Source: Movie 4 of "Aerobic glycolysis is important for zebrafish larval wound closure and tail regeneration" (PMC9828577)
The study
The authors amputate the fin fold or tail of zebrafish at 2 days post fertilisation, follow wound closure and regrowth, and use chemical inhibitors to test what glycolysis and lactate production do in these processes.

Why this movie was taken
It shows a distal fin fold amputation, a cut just distal to the tip of the notochord, in 400 µM GNE-140. GNE-140 inhibits lactate dehydrogenase, the enzyme that converts pyruvate to lactate and regenerates NAD+. A companion movie shows a 1% DMSO control. This is a single panel of transmitted light with no fluorescent marker; the dark branched marks are pigment. Genotype is not stated for the movie (related still images are wild type). Stills were taken every 2 s over 12 min (360 images) and rendered as a 9 s movie; the file holds 270 frames. The exact delay after the cut is not stated. No scale bar or clock.

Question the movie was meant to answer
How do the shape and width of the cut fin edge behave over about 12 min in the presence of this inhibitor?

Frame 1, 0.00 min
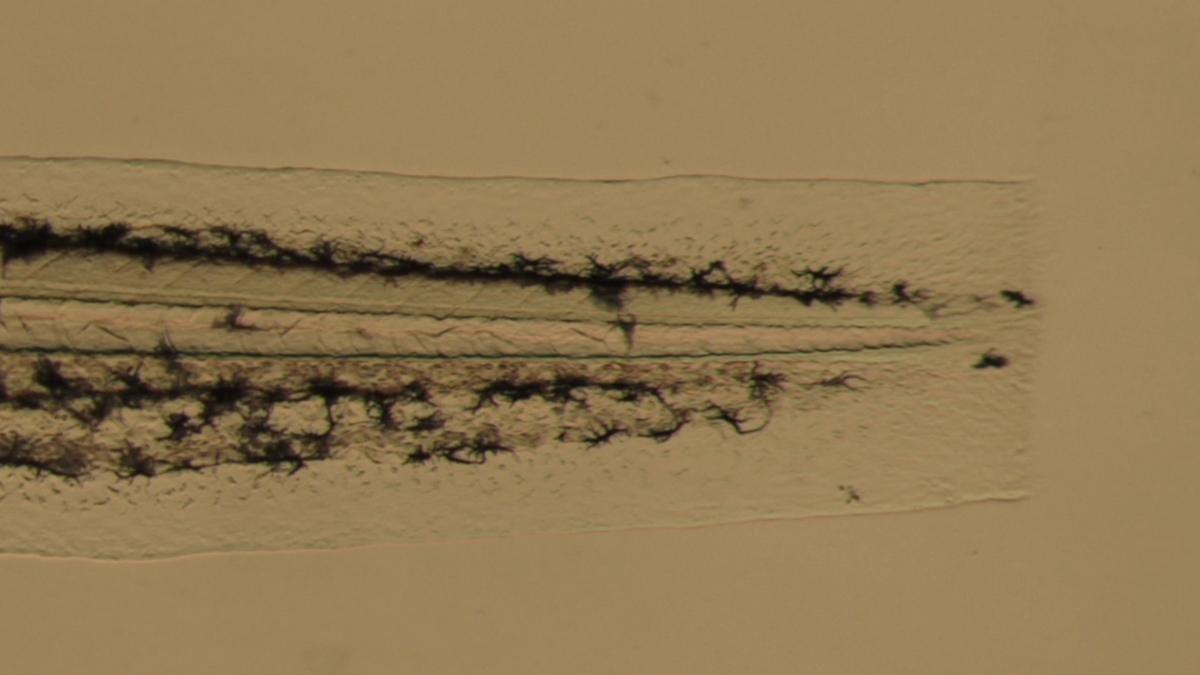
The tail of a 2-day zebrafish larva has just lost the distal end of its fin fold. The fold is two thin epidermal sheets, each an outer periderm over basal cells, back to back around a narrow space holding collagenous actinotrichia and a few mesenchymal cells. Along its axis run the notochord, chevron-shaped muscle blocks and the caudal vessels and blood-forming tissue, flanked by stripes of branched melanophores.

In larval fins generally, a cut exposes the tissue to dilute medium, and osmotic and damage signals set off closure within minutes: basal cells migrate toward the wound while actomyosin at the margin contracts, drawing the edge together. GNE-140 tests whether this fast response needs lactate dehydrogenase, which regenerates the NAD+ that keeps glycolysis making ATP. If it does, the edge should stay straight and wide; comparison requires the DMSO movie.

At this point the wound looks essentially uncontracted. The cut runs straight across the fold, its dorsal and ventral corners are still nearly square, and the fin margins reach it without pinching inward. The notochord tapers to an intact tip short of the wound, so the injury is confined to the fin fold, and two melanophores beside the cut offer natural landmarks for tissue movement.

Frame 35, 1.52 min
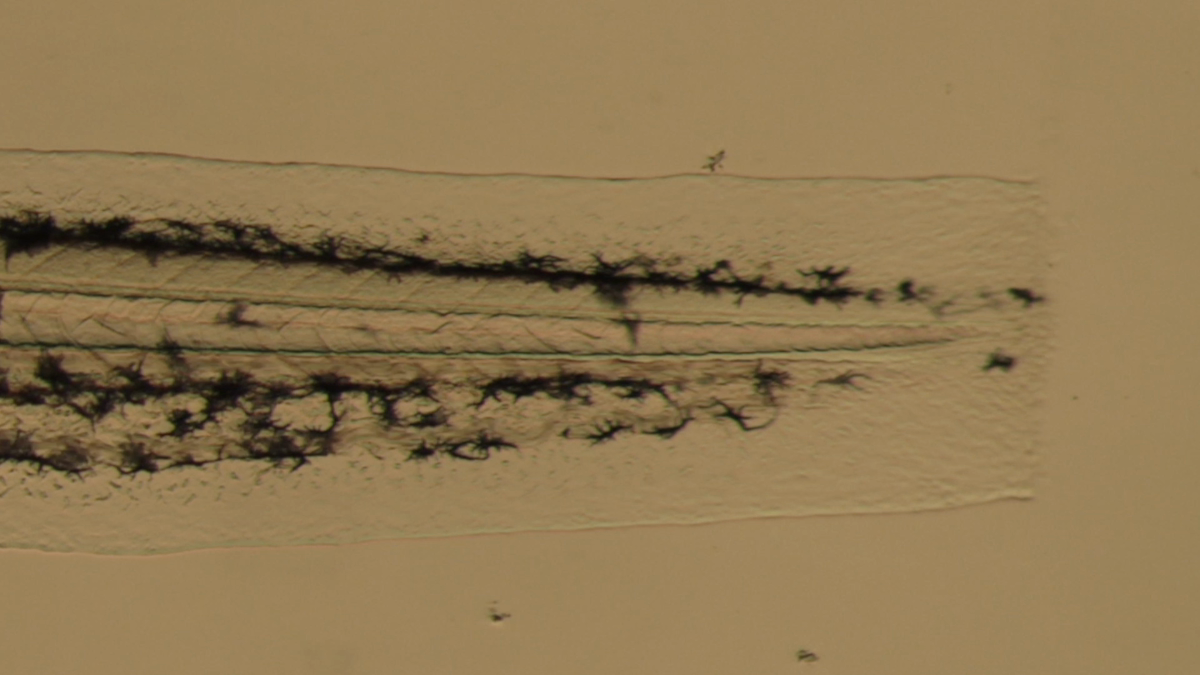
The cut fin fold shows no net contraction of the epidermis through this first minute and a half. The wound margin remains straight, its dorsal and ventral corners stay nearly square, and they are as far apart as before or about 1% farther. The two distal melanophores move with the notochord tip, but they end about 5% farther apart across the fin axis, and the fold beside them widens by 1-2%. The stump is therefore probably settling flatter or rolling slightly as the whole tail tilts; nothing is being gathered toward the wound.

If actomyosin were drawing the margin together, the corners should approach each other, and they do not. Weak contractile force from impaired glycolysis under GNE-140 would probably look like this, but so would an ordinary lag before contraction, and the time since the cut is unknown. Local cell movements or tension too small to deform the fold could also go unseen without a marker.

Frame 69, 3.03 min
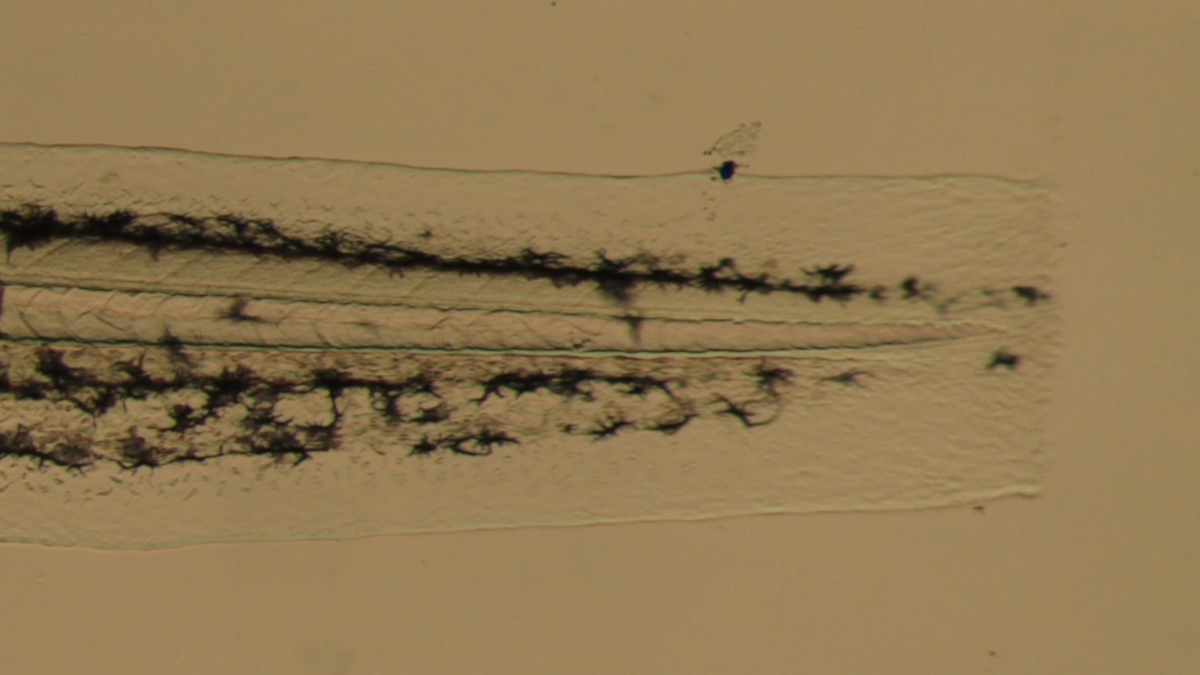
The epidermis at the cut may be starting to pull in, but only barely. The dorsal and ventral corners lie about 2-3% closer together than before, while the fold farther toward the trunk keeps its width, which argues against a simple shift of the tail. The change is near the limit of measurement on such faint corners, and a slight roll or focus change could contribute. The margin remains broad and nearly straight, and the distal melanophores keep essentially the same spacing, so no purse-like gathering has developed.

If the narrowing is real, actomyosin near the margin can still generate some tension under GNE-140, perhaps using existing ATP or mitochondrial supply. A slow start and partial inhibition remain indistinguishable here.

Between the ventral pigment stripes, the fine texture of the vascular tissue keeps changing while its melanophores stay put, consistent with blood cells still circulating. The weak closure therefore probably does not reflect a dying larva.

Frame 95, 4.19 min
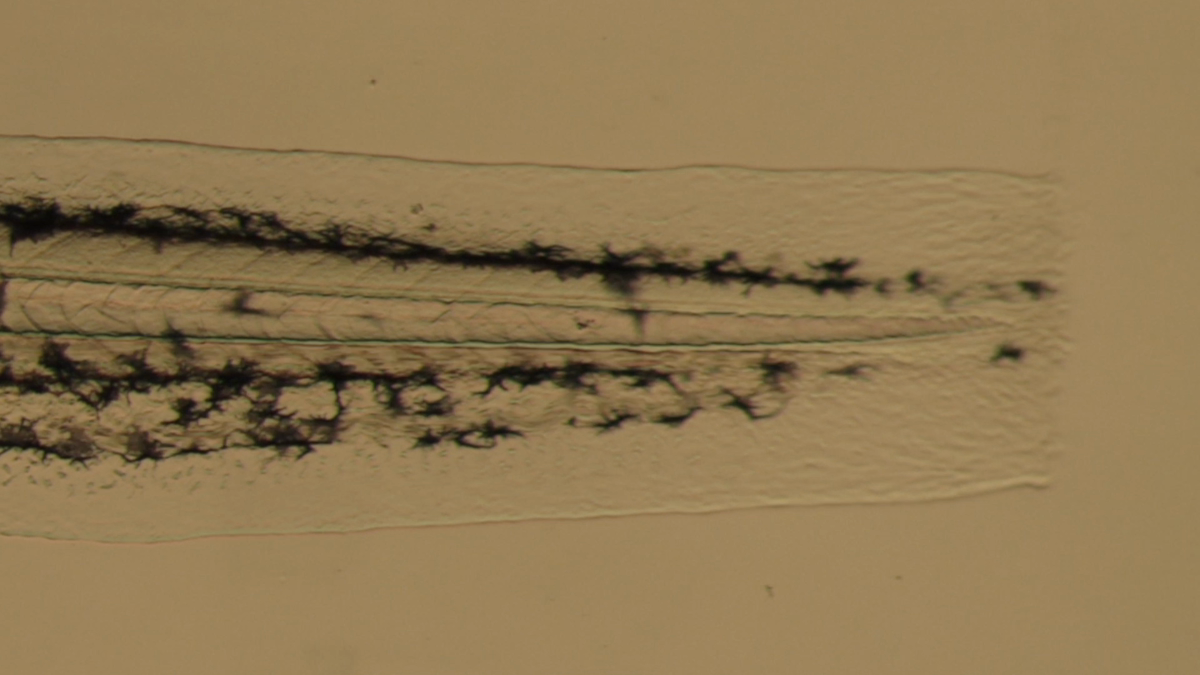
The cut fin fold still resists closing: over this minute its epidermis gathers little, if at all. The dorsal and ventral corners are perhaps another 2% closer, again within the error of locating such faint corners, while the fold nearer the trunk keeps its width. The same direction twice makes a slow contraction a little more believable, but the margin is still broad and nearly straight, without a purse-like curl. The two distal melanophores keep their spacing and shift with the notochord tip, so the deeper tissue near the stump is not being dragged toward the wound.

Fine ripples lie across the distal fold near the cut. They could be actinotrichia and epidermis wrinkling under mild tension, but they were already present and change with focus, so they are not firm evidence of contraction. If real, the tension is probably weak or confined to the margin. Whether GNE-140 is limiting it still needs the DMSO comparison.

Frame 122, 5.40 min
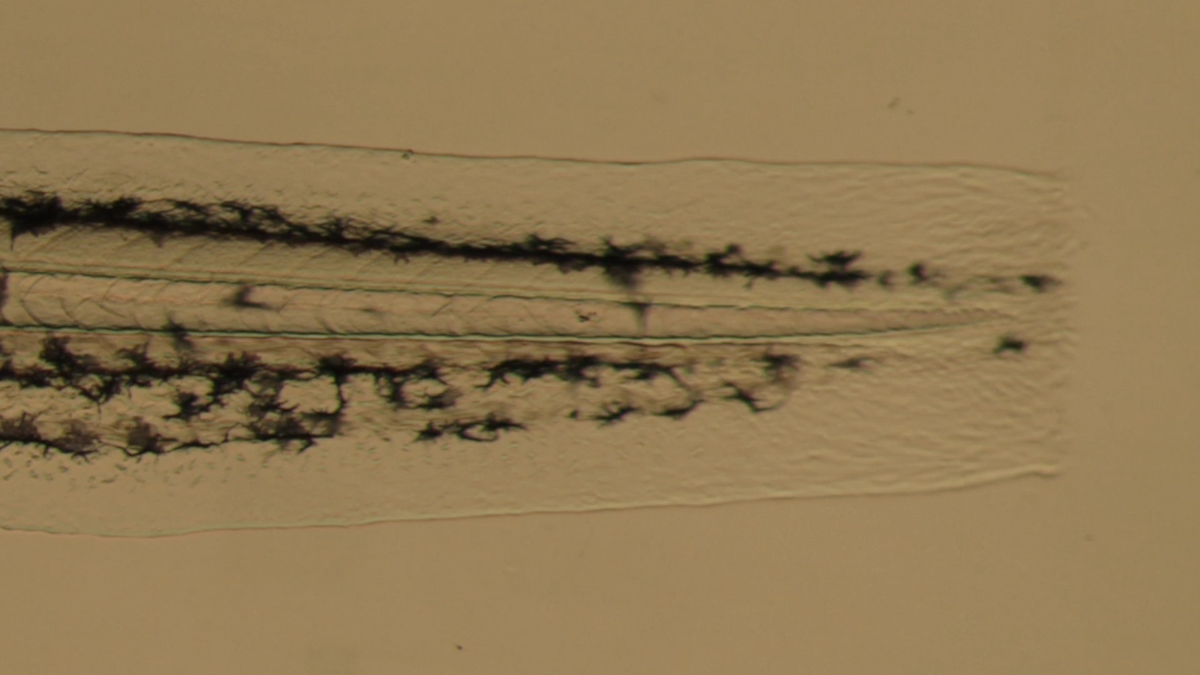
The epidermis at the cut is now drawing in slowly but measurably. The dorsal and ventral corners come about 3% closer together, roughly twice the previous pace, while the fold beside the notochord tip narrows by only 1-2% and the fold farther toward the trunk keeps its width. Three intervals in the same direction, confined to the distal end, favour slow, local contraction over tail roll. The fin margins bend inward only just before the corners, and the wound face remains broad and nearly straight.

This would fit weak actomyosin tension at the rim that the rest of the fold, stiffened by actinotrichia, mostly does not follow. The stump interior may be starting to respond: the two distal melanophores are about 3% closer together across the fin axis. The rim has also crept distally, leaving the ventral melanophore about 40% farther from the wound face than at the start. Tissue may be lengthening as it narrows, or a curled rim opening. Ripples across the distal fold look slightly clearer, though focus could explain that.

Texture among the ventral vessels still changes, consistent with continued blood flow, so general collapse of the larva remains an unlikely cause of the weak closure.

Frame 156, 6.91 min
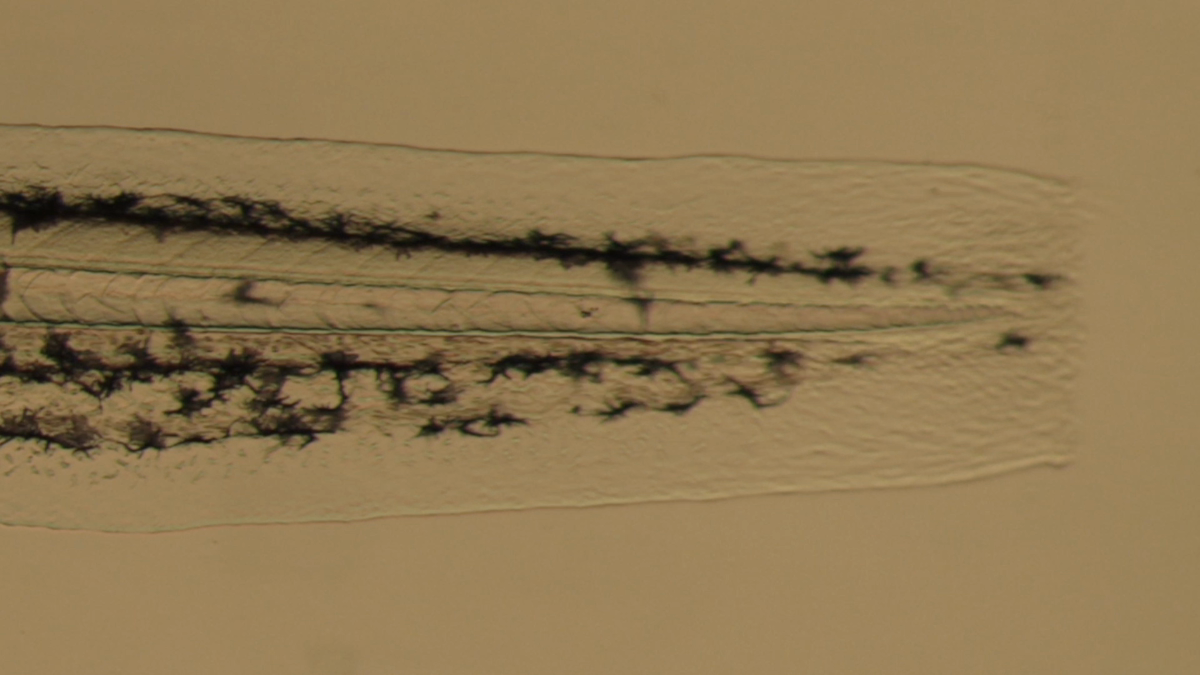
The epidermis at the cut is now contracting more convincingly, though still slowly. The dorsal and ventral corners have come about 5-6% closer together, the largest step so far, while the fold beside the notochord tip narrows by about 2% and the fold level with the mid-tail and farther toward the trunk changes by 1% or less. The dorsal and ventral fin margins now both turn inward just before the wound, more clearly than before, so roll of the whole tail is a poor explanation.

Tension is probably being generated by actomyosin along the rim and bending the weakly supported corners first, while the actinotrichia-stiffened fold holds its width. Ripples in the distal ventral fold look more distinct, as expected if the sheets are buckling under that pull, though focus still matters. The two distal melanophores come another 3% closer across the fin axis, so the stump interior is beginning to be gathered too. The rim again edges distally beyond them, and the wound face stays broad.

Contraction under GNE-140 is therefore not abolished; whether it is slowed or weakened needs the control. Shifting texture in the ventral vessels remains consistent with blood flow.

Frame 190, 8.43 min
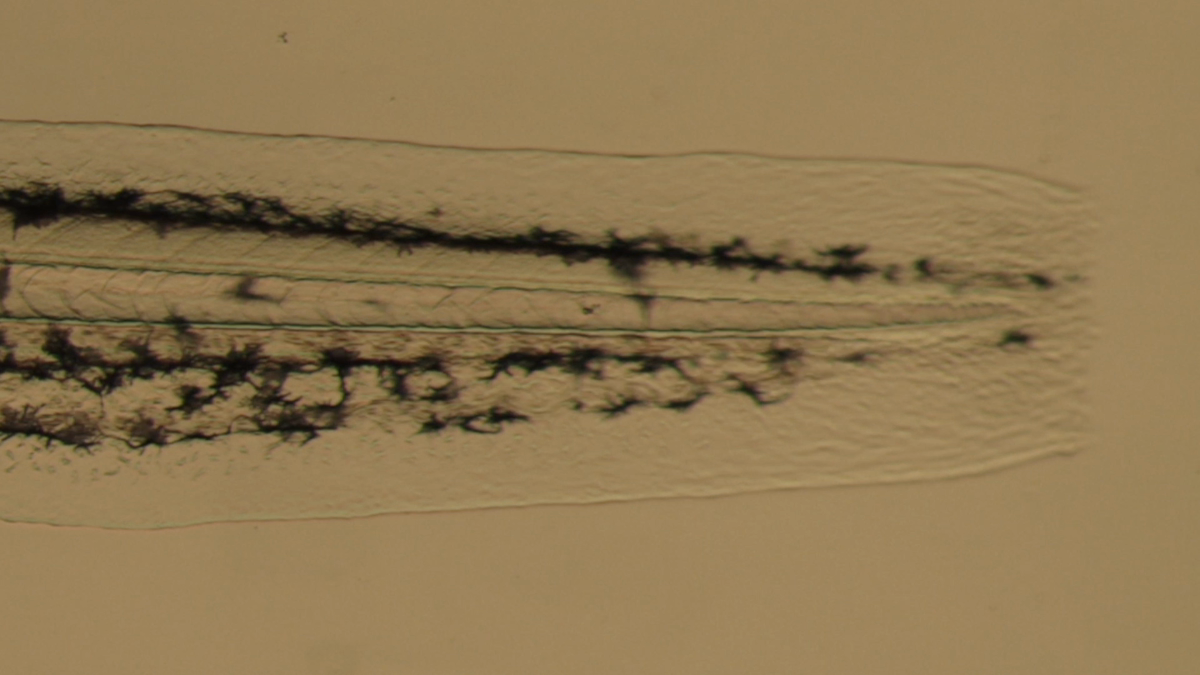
The epidermis at the cut keeps contracting, at a pace equal to or slightly above the previous interval. The dorsal and ventral corners come roughly 7% closer, while the fold at mid-tail keeps its width and the fold just proximal to the corners narrows by about 2%. The pull is therefore strongest at the rim, and both fin margins now bend inward toward a tapered stump.

The stump interior follows: the two distal melanophores come about 6% closer across the fin axis, their largest step so far, mainly because the dorsal one swings toward the axis. The rim also keeps moving distally, and a pigment speck that looked like the drawn-out tip of the dorsal melanophore now lies beyond it, probably carried by that tissue. The stump may be squeezed longer as actomyosin narrows it, basal cells may be migrating toward the wound, or a curled rim may be opening. In larval tail fins, superficial cells close by purse-string contraction while basal cells migrate within seconds of injury (PMC7721437). Without cell outlines, these cannot be separated.

Sustained contraction at this pace weakens the idea of a simple block: under GNE-140 it proceeds, perhaps after a lag. The wound remains wide, and only the control can show whether it is delayed or weakened.

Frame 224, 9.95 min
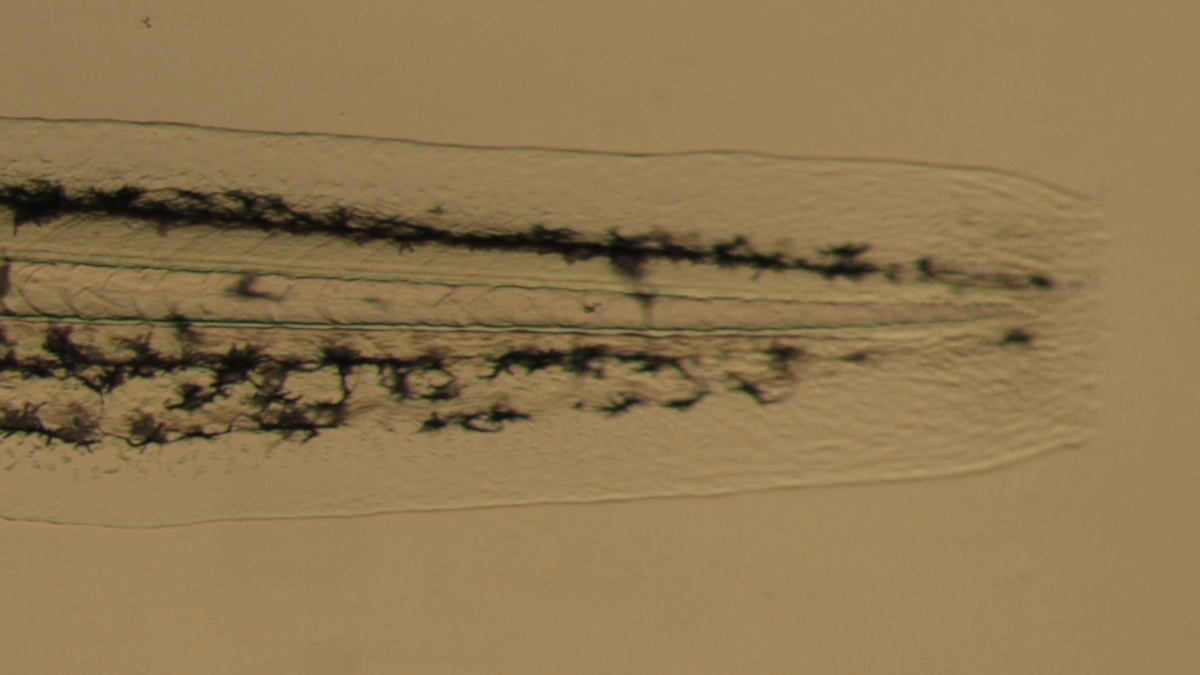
The epidermis at the cut keeps contracting at essentially the same pace. The dorsal and ventral corners come roughly another 6-7% closer, while the fold at mid-tail keeps its width and the region just proximal to the corners narrows by about 2%. The wound face moves farther distally relative to the melanophore bodies. The pigment beyond the dorsal melanophore separates into two faint specks, the outer one advancing with the rim, so tissue there is carried distally, whether by lengthening, cell migration or a curled rim opening.

The two distal melanophores come about 3% closer across the fin axis, continuing an approach already under way. The tissue between them and the wound also looks darker and more mottled. Cells there are probably being packed into a thicker, buckled layer by actomyosin tension; the pigment and muscle nearer the trunk stay about equally sharp, so a general focus change is a poor explanation, though a change local to the stump could add to it.

Contraction under GNE-140 is therefore sustained, but the stump remains wide and open. Changing streaks beneath the notochord remain consistent with blood flow.

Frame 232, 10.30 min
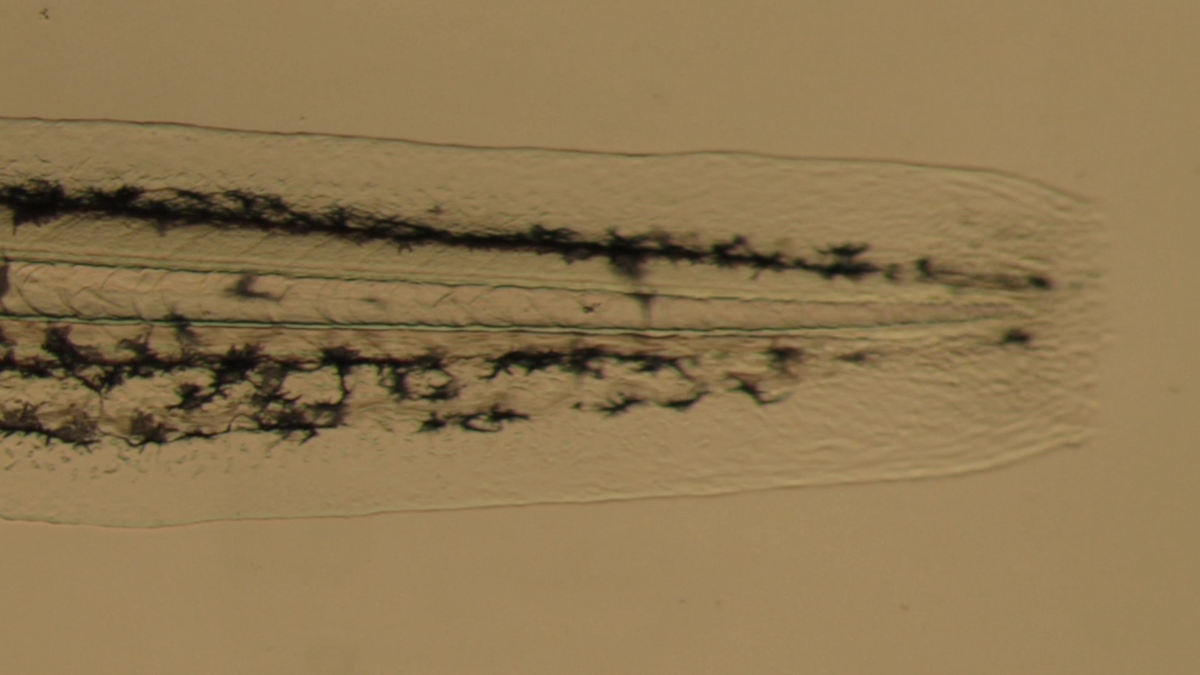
The circulation is the only part of the tail that visibly changes over these 20 seconds. Just beneath the notochord, the contents of the axial vessels differ from moment to moment, sometimes resolving into separate dark specks and sometimes smearing into lengthwise streaks, while the neighbouring melanophores and muscle boundaries stay fixed. This is what blood cells moving in pulses would produce: probably sharp when they slow between heartbeats and blurred when they surge. Images 2 s or more apart undersample the heartbeat, so neither heart rate nor flow direction can be read. Continued flow supports the earlier view that the larva is alive under GNE-140, so slow closure is unlikely to reflect circulatory collapse.

The epidermis at the cut shows no measurable further contraction. Its corners, the inward-bent fin margins and the two distal melanophores hold their spacing. At the previous pace, only 1-2% narrowing would be expected in so short a time, so this is not evidence that contraction has stopped.

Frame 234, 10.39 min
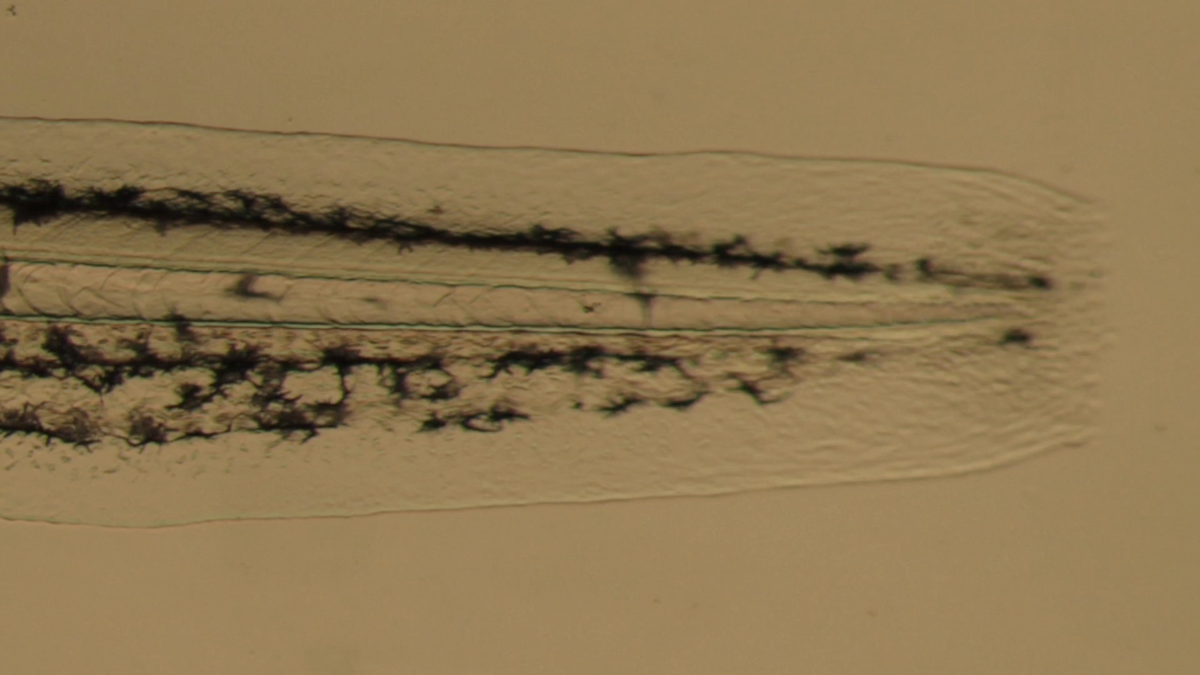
The wounded epidermis does not measurably change over these five seconds. The corners of the cut, the inward-bent fin margins and the two distal melanophores all keep their positions. At the recent pace contraction would narrow the rim by well under 1% in this time, so this says nothing about whether closure has slowed under GNE-140.

Blood cells remain the only visible movers. Beneath the notochord, and deeper among the ventral melanophores where the caudal vein probably runs, smooth lengthwise texture gives way to separate dark specks. The pigment and muscle boundaries beside them are equally sharp at the start and end, so refocusing alone is a poor explanation. The cells have probably been caught in a slower phase of pulsatile flow.

The whole tail, fixed melanophores included, softens for a single image in between, probably a brief jolt. The cells beneath the notochord are already breaking into specks in that image, so the softening does not account for the smooth texture before it.

